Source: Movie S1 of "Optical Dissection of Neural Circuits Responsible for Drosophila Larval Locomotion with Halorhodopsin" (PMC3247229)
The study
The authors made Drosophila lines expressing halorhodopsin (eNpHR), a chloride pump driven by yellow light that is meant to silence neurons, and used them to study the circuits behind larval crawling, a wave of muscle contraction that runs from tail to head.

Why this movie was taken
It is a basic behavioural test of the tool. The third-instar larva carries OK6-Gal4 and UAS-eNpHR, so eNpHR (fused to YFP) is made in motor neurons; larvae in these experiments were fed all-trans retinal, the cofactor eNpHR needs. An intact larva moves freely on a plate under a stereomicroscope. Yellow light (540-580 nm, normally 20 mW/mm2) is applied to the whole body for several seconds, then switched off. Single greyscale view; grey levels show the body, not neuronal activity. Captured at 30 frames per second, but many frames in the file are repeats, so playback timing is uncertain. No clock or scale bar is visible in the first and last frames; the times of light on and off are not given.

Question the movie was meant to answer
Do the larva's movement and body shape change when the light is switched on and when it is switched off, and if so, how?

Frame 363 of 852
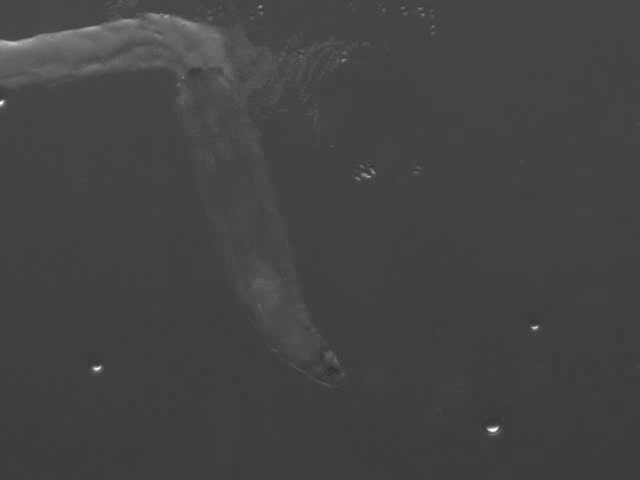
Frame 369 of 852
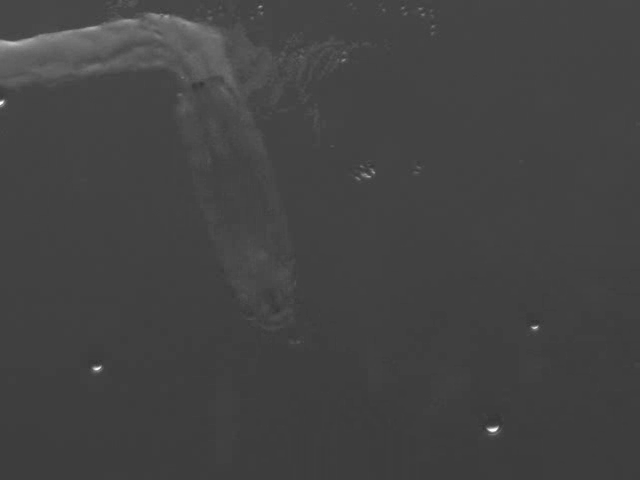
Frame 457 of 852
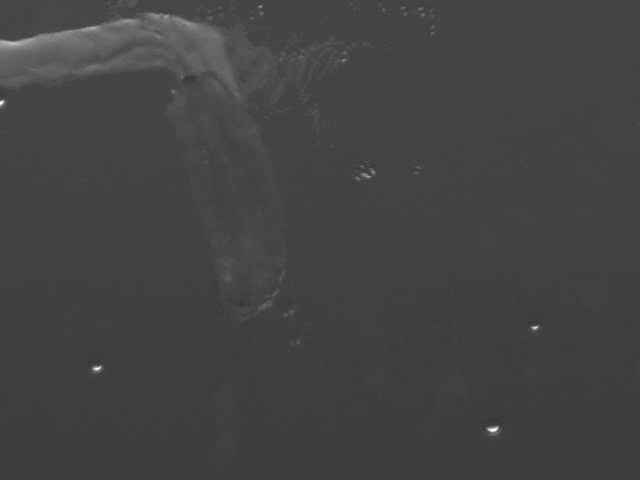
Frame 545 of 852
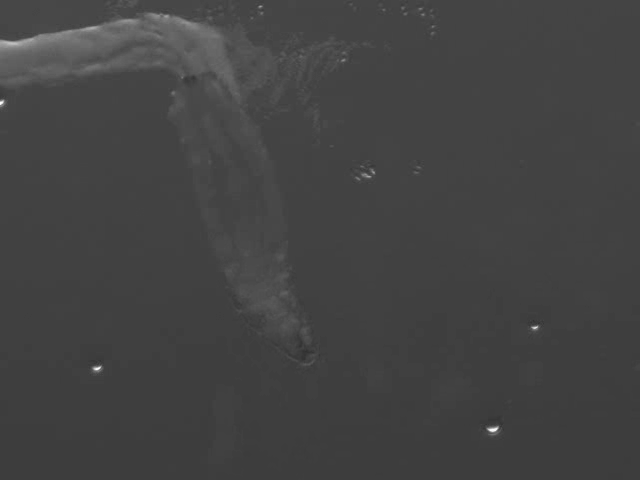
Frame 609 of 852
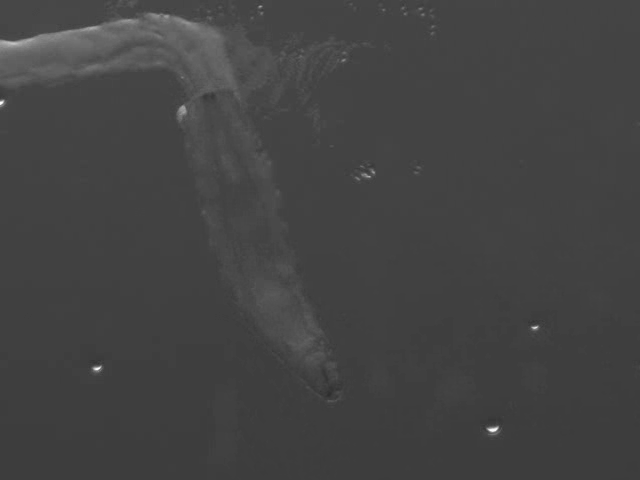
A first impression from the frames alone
Muscle force returns within a few frames of light-off, but tail-led stepping returns only about 8 nominal seconds later. Seen: the body shortens by about a quarter by frame 369 and stays short to about 457-471. It then lengthens, and the tail leads a stride only near 609. The motor output is usable long before the crawling pattern is. Established: a chloride pump loads cells with chloride, which can weaken inhibition after illumination, and hyperpolarized neurons can fire on rebound. Inference: a brief rebound burst explains the onset but not a contraction lasting several stride lengths. The short phase is of the same order as the light period, which would fit slow chloride clearance. Startle, or loss of sensory feedback during the block, could also delay the rhythm.

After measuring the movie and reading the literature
Larva clenches, then re-extends head-first before crawling
In one larva, when the silencing light goes off the body clenches to about 70% of its length within half a second, stays short for about 3 seconds, stretches out again from the head end, and takes its first tail-led step about 8 seconds after light-off.

What cannot be tested comes first. There is one light-off in one larva, none of the five other movies opened repeats it, and the movie has no recording, no dose series and no control for the delay. The cause is untested.

The description itself holds, 1 of 1. Light is on for about 5 s. At light-off the larva shortens to 0.75 of its length in 6 frames and 0.70 in 12, stays near 0.7 until about frame 459, is back to full length by about 590-595, and makes its first clear tail step at 603-619, about 8.0-8.5 s after light-off. Detection threshold hardly matters. Playback is probably near real time.

One part needs correcting. The larva is not still for 8 s. The head end advances from about 3.3 s while the trunk stays within 6 px until about frame 539; the trunk moves by about 555 and the tail last. I could not show that the early head movements are rhythmic, and the test was weak.

The interpretation is partly supported. Contraction of the whole body is better read as excess motor output than as "usable" force. After channelrhodopsin-driven contraction in Movie S4 the head re-extends within about half a second, so slow muscle relaxation is unlikely to explain a 3 s plateau; that is one larva with another opsin. Movie S6, with another driver and 0.8 s pulses, shows no clench at 0.2 s in 0 of 4 light-offs, so I claim nothing beyond this OK6 larva. It also contracts more than the OK6 average of about 87%.

Fig 6C offers an ordinary reason for late stepping: in pinned OK6 larvae, the interrupted wave restarts in 90.7% of cases after 1 s of light but 27.9% after 5 s. Here the light lasted about 5 s, so a new wave was probably needed, and the clench may have held it back as well. Chloride loading stays possible but untested. Startle is unlikely, since larvae without retinal do not contract.

The source paper reports the contraction, attributes it to post-inhibitory rebound, measures it at 0.2 s, and says locomotion resumed "later". The nearest other paper plots the pause from light-off to first crawling contraction in larvae with eNpHR in motor neurons, and describes contraction with temporary paralysis. The main finding is already known. What is left is the length time course and head-first order in one animal, with a simple mechanical explanation available.

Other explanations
1. Wave interrupted and lost, so a new wave must be started (contributor to the late step): about 50%, raised after Fig 6C. Against: Fig 6C scores restart, not delay, and in pinned, dissected larvae.
2. Chloride loading with slow clearance: about 25% as contributor. For: chloride loading and a larger post-light potassium surge than with archaerhodopsin in mouse cortex. Against: equal length of light and short phase in one larva is no test; rebound of motor-neuron firing also occurs with the proton pump Arch in mouse cord.
3. Startle: about 5%. No contraction without retinal at 0.2 s; delay to crawling was not measured in those controls.
4. Loss of sensory feedback as cause of the contraction: about 5%. NP2225 gives none. As a contributor to the late step it is untested.
5. Slow passive muscle relaxation: about 10%, from S4.
6. Playback or encoding artefact: under 5% for the length change. The trunk is low in contrast and the codec could hide small shifts, but the matching stays high (0.8-1.0 at most positions) across the refresh at frame 511.

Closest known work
PMC6029800 (opened by passages; Fig 1 caption read, image and values not seen): nearest. Same organism, eNpHR in larval motor neurons (D42-Gal4), 15 s yellow pulses. It plots the pause from light-off to the first full body-wall crawling contraction, and reports contraction with a period of paralysis on later pulses; at the first pulse larvae were flaccid. Same: contraction and delayed crawling. Left as new: only the length time course and the head-before-trunk-before-tail order, in one larva.
PMC3247229 (source, opened): contraction, later recovery, and loss of wave restart with longer light.
PMC5550280 (opened by passages): motor-neuron rebound after Arch and eNpHR in mouse cord; the rhythm speeds up there.
PMC10400552 (opened by passages): ionic after-effects of halorhodopsin versus archaerhodopsin.
PMC3397962 and PMC10409504 (opened by passages): no matching delay found.

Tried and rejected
Regular anterior rhythm during the gap: not shown (weak 72-frame peak, 0.26), and the test also failed on the pre-light stretch, so it is a weak negative. S4 skeleton length: rejected for threshold bias. Trunk shifts after 555: rejected for poor matching. Repeat in S2 and S3: no usable light-off. Frozen frames as cause of the plateau: rejected, small head movements continue between 391 and 459. "Head and anterior trunk recover together from 3.3 s": withdrawn, since the trunk is near still until about 539.

